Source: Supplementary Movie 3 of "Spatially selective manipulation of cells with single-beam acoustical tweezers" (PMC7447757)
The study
The authors build miniaturized tweezers from spiral electrodes on a piezoelectric substrate, which send a focused acoustical vortex (a central pressure node surrounded by a ring of high intensity) into a microfluidic chamber, and test what it does to individual human cells.

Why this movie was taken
It is one of the cell manipulation tests. Suspended MDA-MB-231 human breast cancer cells (target cell radius 7 ± 1 µm) lie in a 38 µm high PDMS chamber on glass treated against adhesion. Tweezer 2 is used (longitudinal mode, 43.5 MHz, vibration below 0.5 nm). Unlabelled transmitted light, inverted microscope, ×20 objective; cells are bright discs with dark rims because focus is deliberately off. Four blurred dark triangular marks on the glass substrate show the position of the vortex core. The tweezers stay fixed while a motorized XY stage moves the chamber. Single panel after a "Movie 3" title card; playback accelerated by a factor 2; no clock or scale bar.

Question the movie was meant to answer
When the chamber is moved in X and Y with the tweezers in use, how does the cell at the marks move relative to the other cells?

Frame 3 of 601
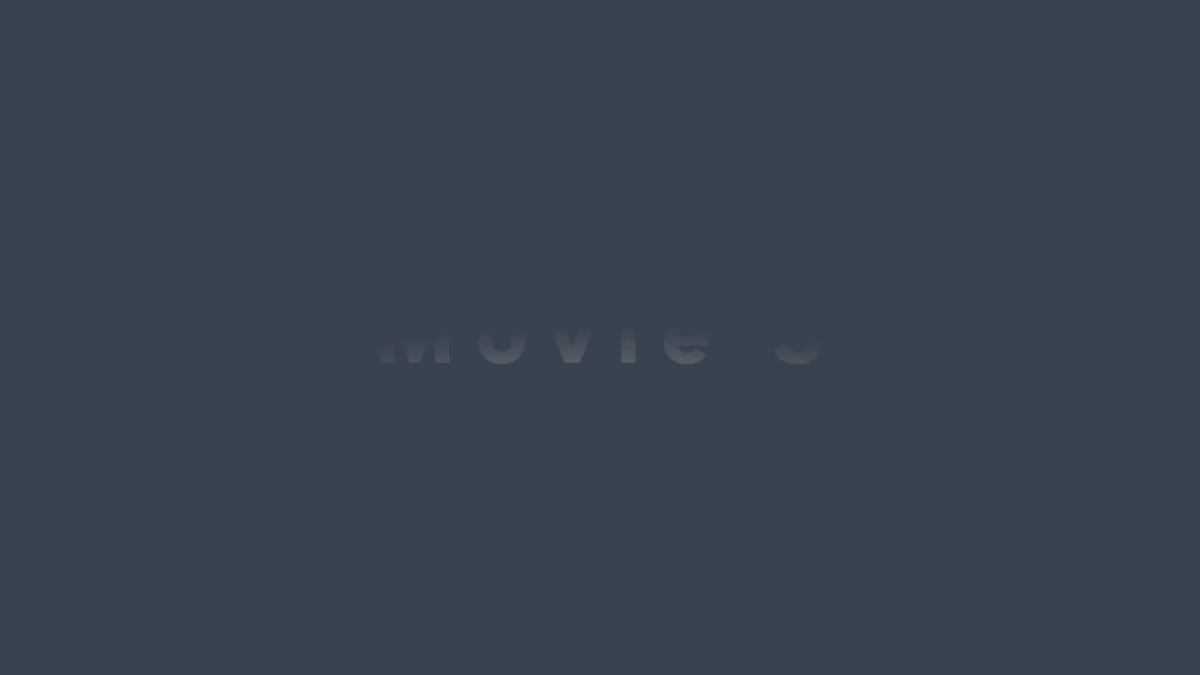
The system is a suspension of MDA-MB-231 cells, a human breast cancer line that normally spreads and crawls on a substrate. Detached, and kept over glass treated against adhesion, such cells generally round up under the tension of their actomyosin cortex, so little besides weight and fluid drag should hold each one in place. At 43.5 MHz the wavelength in water is roughly 35 µm, so a cell about 14 µm across is small enough to sit within the vortex core. Mammalian cells are usually slightly denser and less compressible than their medium, and acoustic radiation force therefore tends to push them toward pressure minima; the surrounding high-intensity ring should act as a wall around a cell in the core and push back its neighbours.

The experiment sets that force against drag. As the stage carries the chamber past the fixed tweezers, free cells should travel with the fluid and glass, whereas a trapped cell should stay at the marks. A cell stuck to the glass would instead move with the chamber.

The state of the cells is still unknown: only the title card is fading in, with no cells or marks visible, so trapping, adhesion and cell condition cannot yet be judged.

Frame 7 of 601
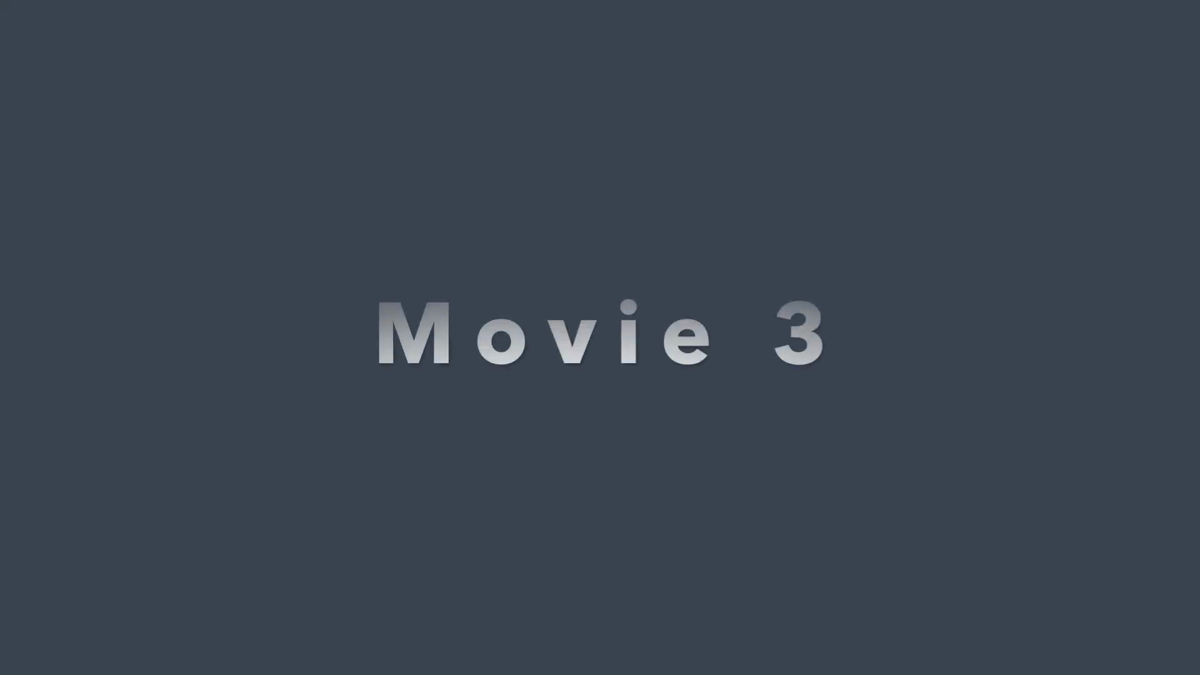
The cells are still out of view: only the title card has become fully legible, so this interval says nothing about whether an MDA-MB-231 cell is held, adhering or healthy. The expectations set out earlier are neither supported nor weakened.

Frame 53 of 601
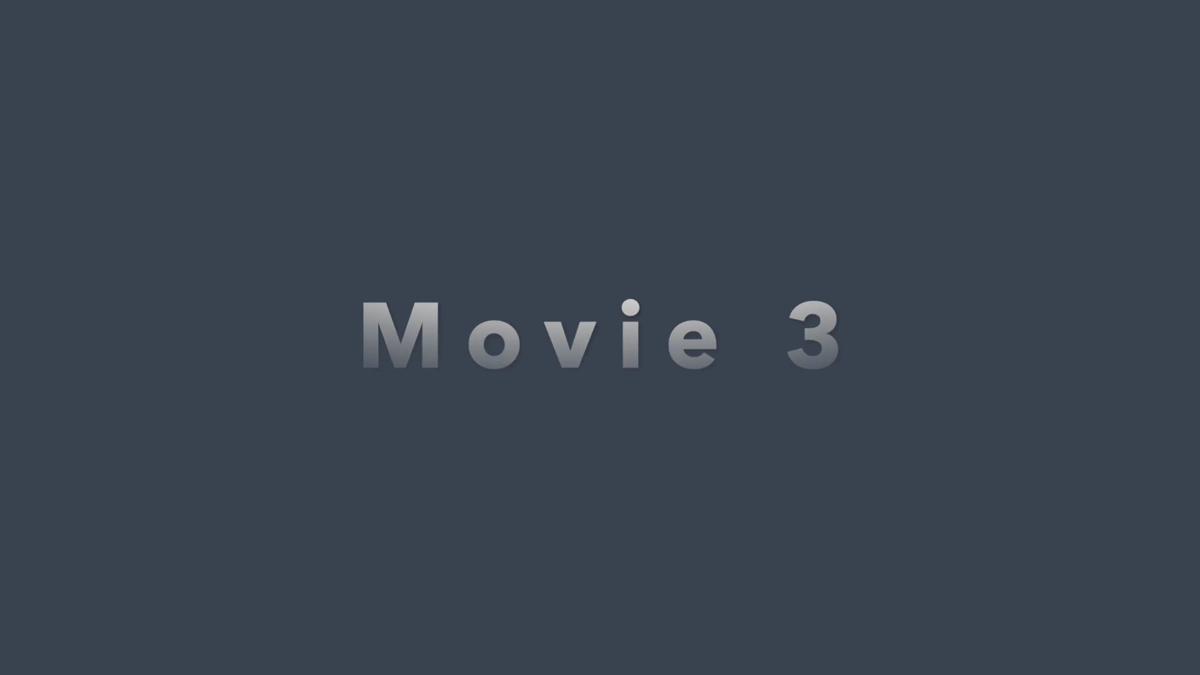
The MDA-MB-231 cells have not yet been shown: the title card stays up through this interval and is only now fading out, so neither the chamber nor the marks can be seen. Nothing can be concluded about trapping, adhesion or cell condition, and this stretch of the movie is not experimental time during which the cells could be said to have stayed still.

When the chamber appears, the first useful evidence will be whether a round cell already sits at the marks and whether its neighbours are separate and round, as expected for unattached cells. A cell at the marks in a still view would not by itself show trapping, since it could have settled there or stuck to the glass; only its motion relative to the other cells, once the stage moves, can separate these.

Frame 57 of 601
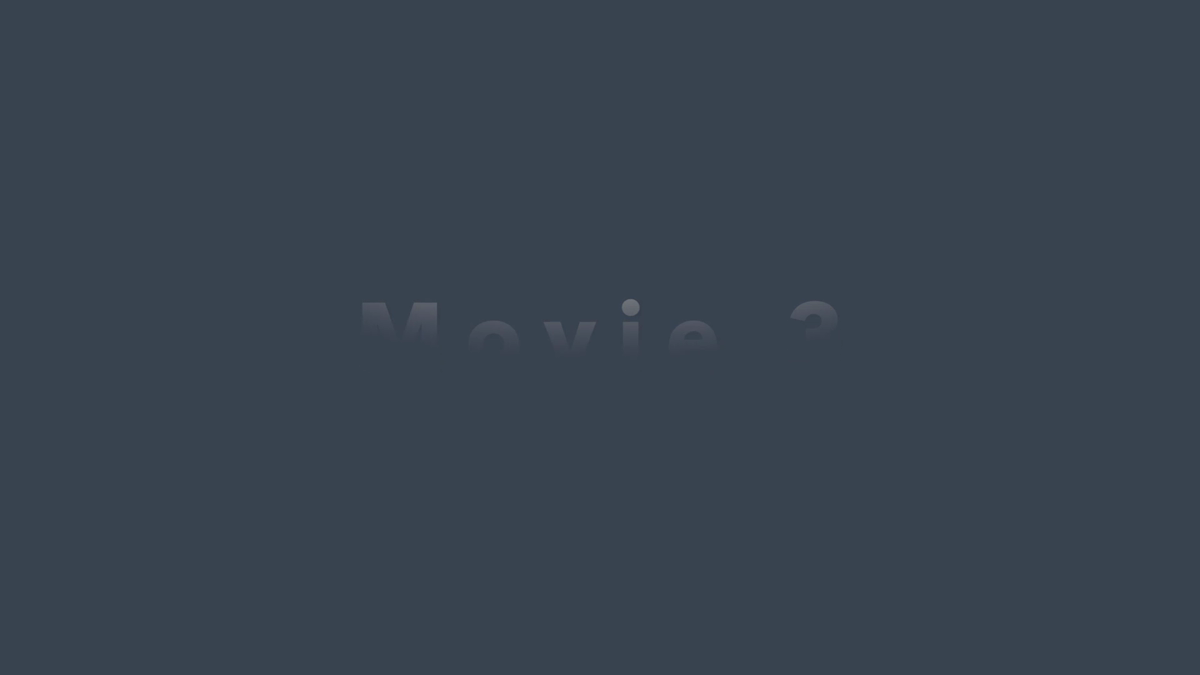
The MDA-MB-231 cells are still not in view: the title card has nearly faded, and neither the chamber nor the marks at the vortex core have appeared. This interval therefore gives no evidence about trapping, adhesion or cell condition, and leaves the earlier expectations as they were.

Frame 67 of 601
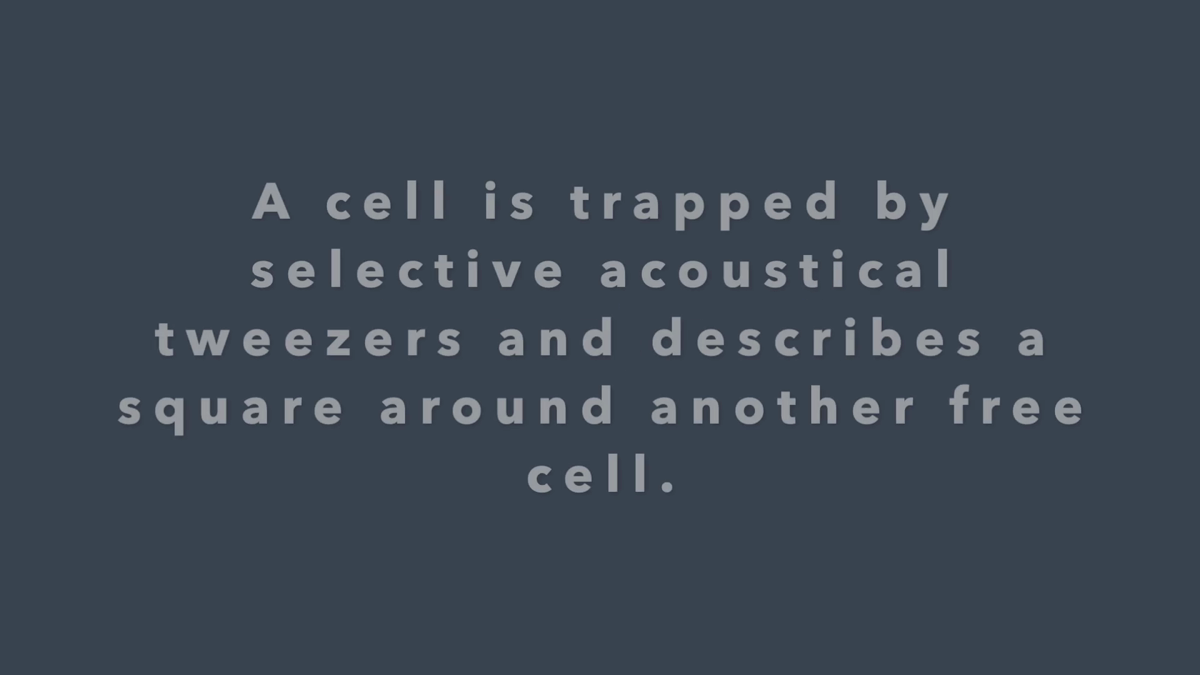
The MDA-MB-231 cells are still out of view, but a caption now gives the authors' claim: one cell is trapped and describes a square around another, free cell. That is their description of the outcome, not yet evidence from the cells.

It does sharpen what to look for. Because the tweezers are fixed, the square would be the trapped cell's path relative to the chamber; in the image, that cell should stay at the marks while the free cell travels a square around it, carried with the fluid and glass. Selectivity would mean that the free cell keeps its place among the other cells even when the vortex passes nearby, presumably because radiation force falls off quickly outside the high-intensity ring. Moving with the chamber would not by itself prove that this second cell is free, since a cell stuck to the glass would do the same.

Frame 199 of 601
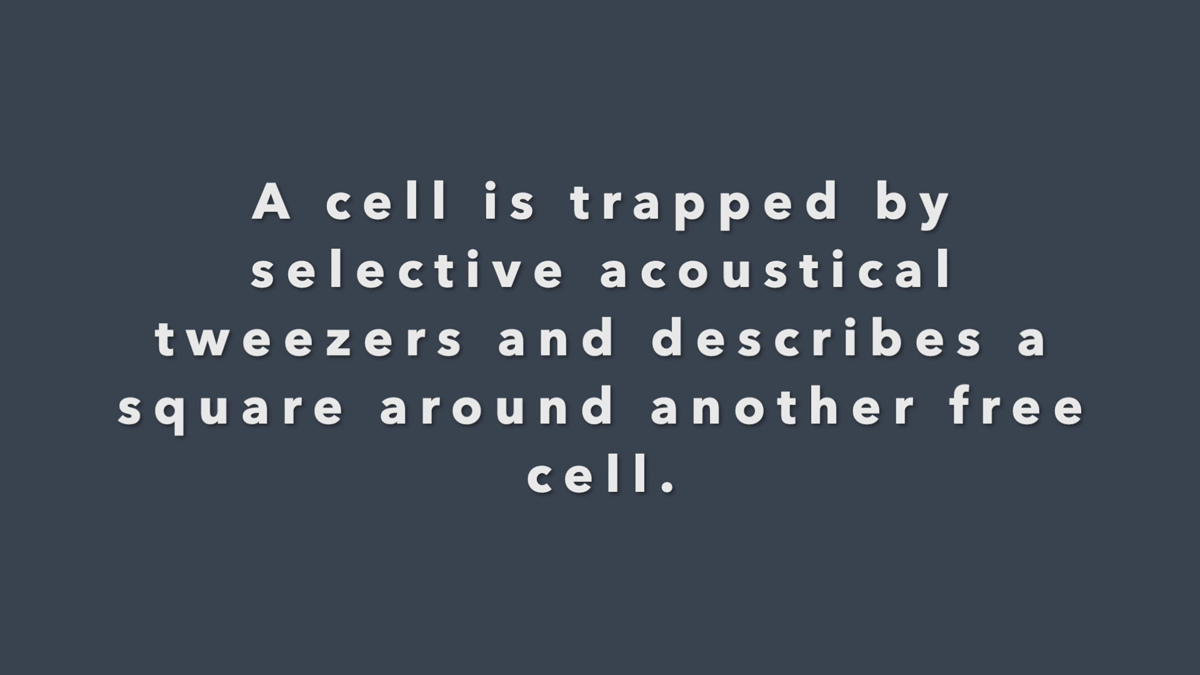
The MDA-MB-231 cells remain out of view: the caption naming one trapped cell and one free cell stays up for the whole interval and is only beginning to fade. No cell can be judged trapped, free, stuck or healthy, and this stretch is not experimental time during which the cells could be said to have held their positions. The authors' claim of a square path around a free neighbour therefore stays untested, and the earlier expectations are unchanged.

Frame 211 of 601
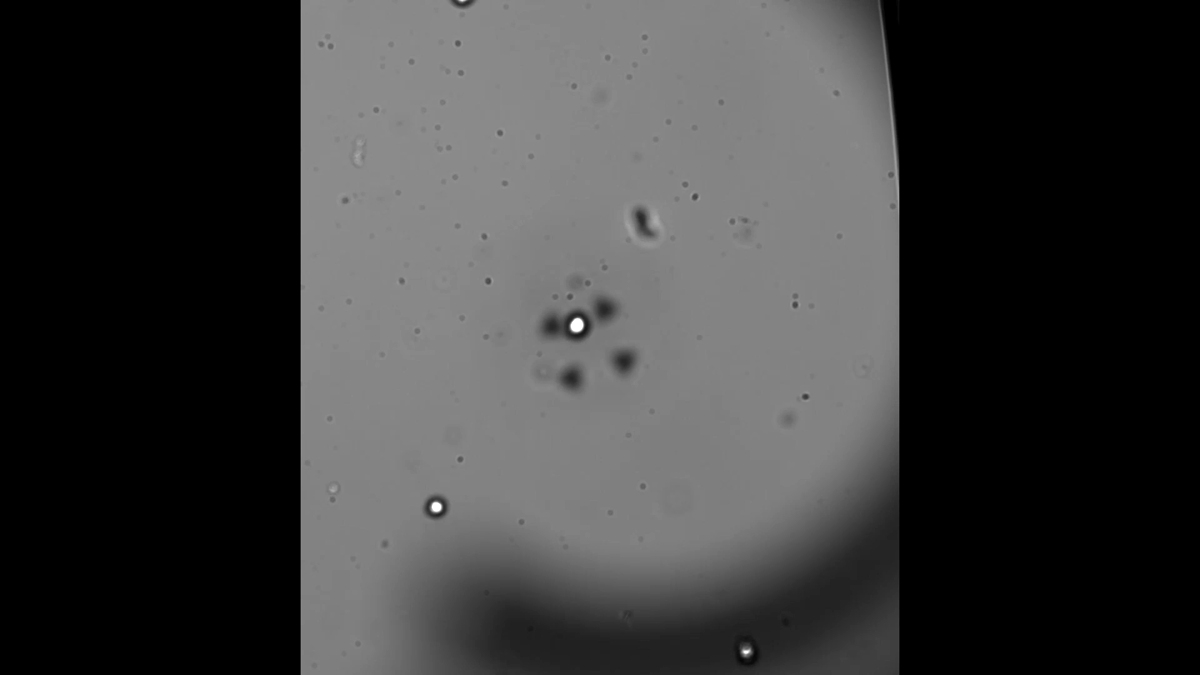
The MDA-MB-231 cells are now in view as a sparse suspension, and the ones fully in view are rounded and well separated. This fits unattached cells held round by cortical tension, although defocus hides fine membrane detail and gives no measure of viability. One cell already lies within the group of marks. Another sits alone a good distance away and may be the free neighbour named in the caption; a third lies near the dark band, and a fourth is cut off by the edge of the view. The irregular, bent body near the marks does not look like a healthy round cell and is probably debris or a damaged cell.

The cell at the marks lies off their centre, close to two of them, by less than a cell diameter. It may not yet be captured, drag may be displacing it within the trap, or the blurred marks may not align exactly with the vortex core. This single view cannot separate these possibilities, or show trapping; motion relative to the other cells is still needed.

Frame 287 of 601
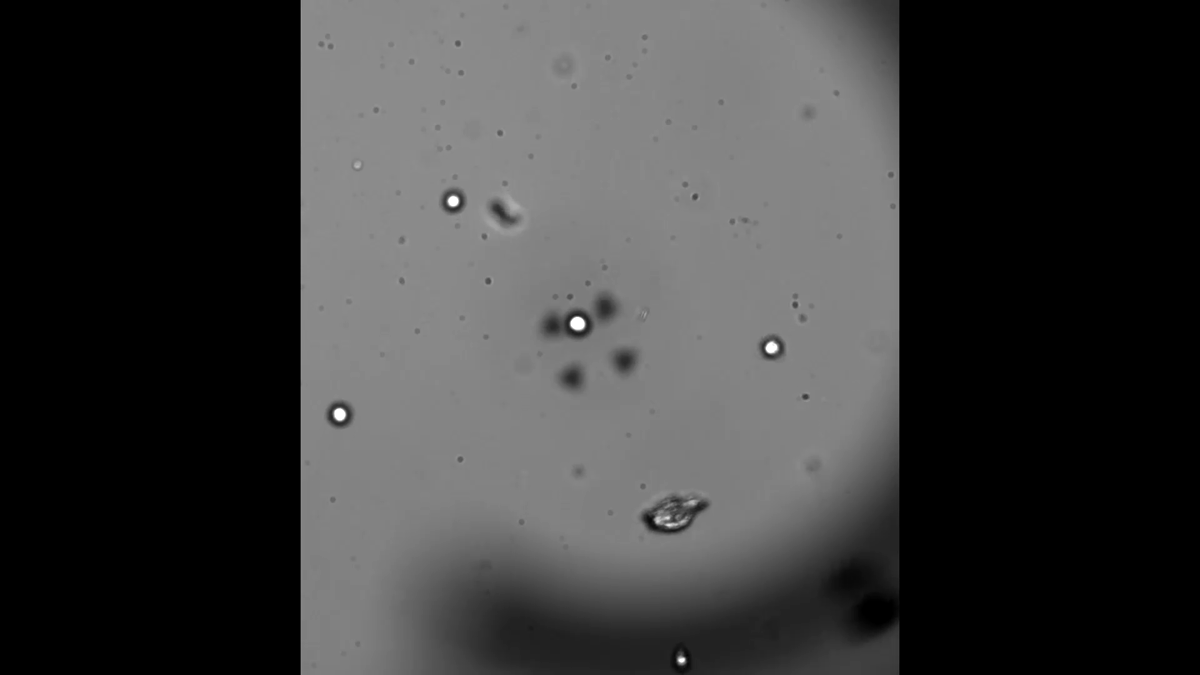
The MDA-MB-231 cell at the marks is now held against the moving chamber, the first real evidence of trapping. Three other round cells, two seen from the start and one that entered later, travel past by up to about a dozen cell diameters, while this cell barely shifts. Radiation force toward the pressure node probably balances drag from the passing fluid. Adhesion to the chamber is ruled out for the held cell, but not for all the others; two keep their spacing, and the third slips about one diameter closer.

The held cell also spins: its slightly oval outline turns steadily in one sense, whereas a free neighbour keeps its orientation. The vortex or the flow it drives probably applies a torque; acoustic vortex fields can rotate small particles (PMC12412625).

The bent body does not follow the chamber either. It circles the marks five to six diameters out, in the same sense as the cell's spin, while turning on itself in the opposite sense. Swirling streaming around the core or weaker outer rings may be guiding it. An angular, spindle-shaped body moves with the cells and may be a spread cell or debris.

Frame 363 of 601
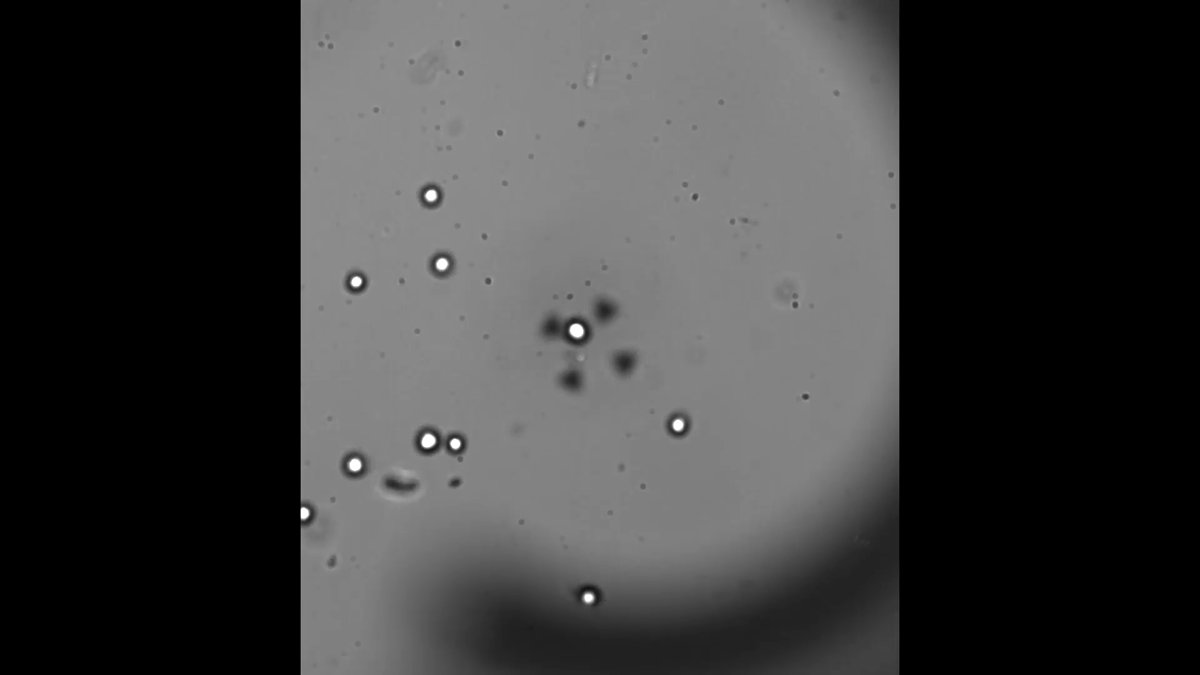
The trapped MDA-MB-231 cell now stays held through two right-angle turns of the stage, so its path through the suspension gains two corners. Its round neighbours finish the first leg and pause, stream sideways past it, then sweep off at roughly 90°, back opposite to their first direction. The held cell shifts with each new flow by only about a quarter to a third of a diameter, as if drag pressed it to one side of the pressure node. Its larger offset survives both turns, so misaligned marks are the likelier explanation. It keeps spinning in the same sense, but more slowly.

One neighbour passes about three and a half diameters from the held cell without capture. In earlier work with a similar device, neighbours beyond the first ring also stayed put (PMC6461452). Yet this cell closes on the probable free cell by about two diameters, so at least one is not stuck to the glass; uneven flow or weak outer forces could explain this.

The bent body spins nearly in place during the sideways leg, where the probable free cell crosses its outline undeflected, so the two probably lie at different heights. When the flow turns, it leaves its arc and moves off across one of two closely paired cells, suggesting that its hold is weak.

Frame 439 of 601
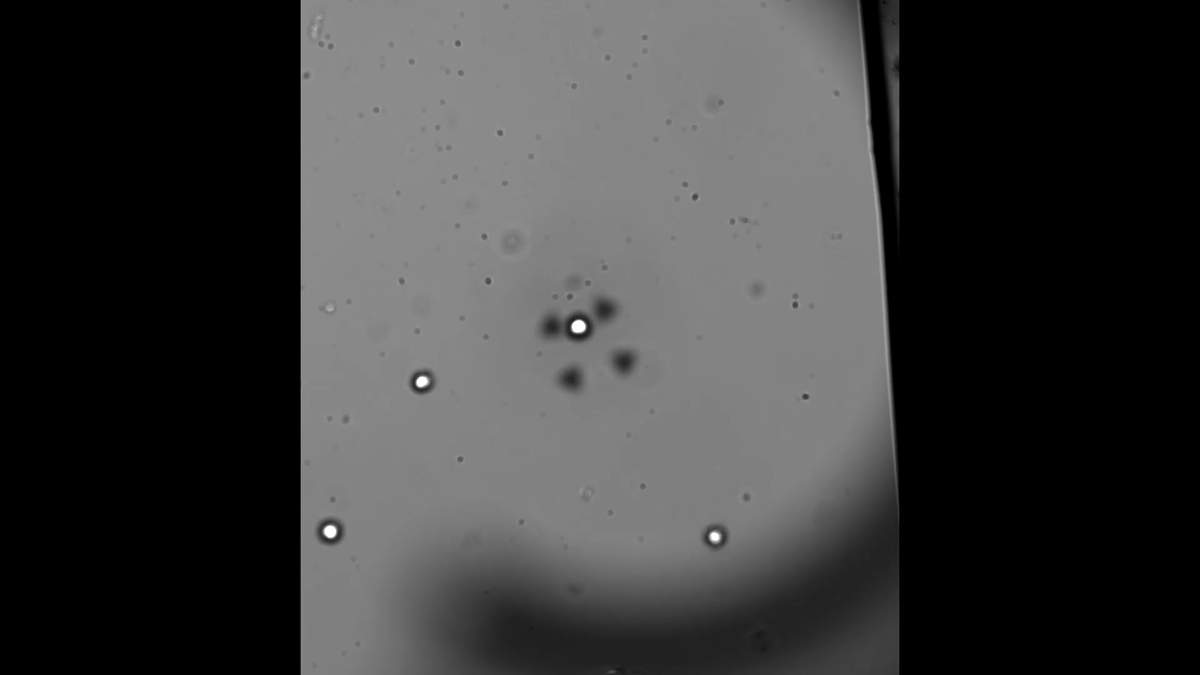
The trapped MDA-MB-231 cell stays captured through two more right-angle turns and so closes its square around the free cell. Its neighbours finish one leg, move sideways together by about eleven cell diameters, then go in the direction of the first leg, pause and start back. The free cell has by now been on every side of the trap. Near the end of the sideways leg, the held cell comes back, relative to it, to within a quarter of a diameter of a position passed on the first leg. It has gone once around, never closer than about four and a half diameters. Another distant cell confirms the return to within half a diameter.

The held cell shifts by only about a third of a diameter with the sideways flow and then back, as expected if radiation force acts like a spring against drag.

A straight edge, probably the chamber wall and also seen at the start, reappears with the sideways movement, supporting transport of the suspension with the chamber. In the last leg, one distant cell closes on the free cell by under a diameter, so at least one still slips relative to the chamber; uneven flow or weak outer acoustic forces could cause this. The bent body leaves alongside the paired cells, indicating that the field no longer guides it.

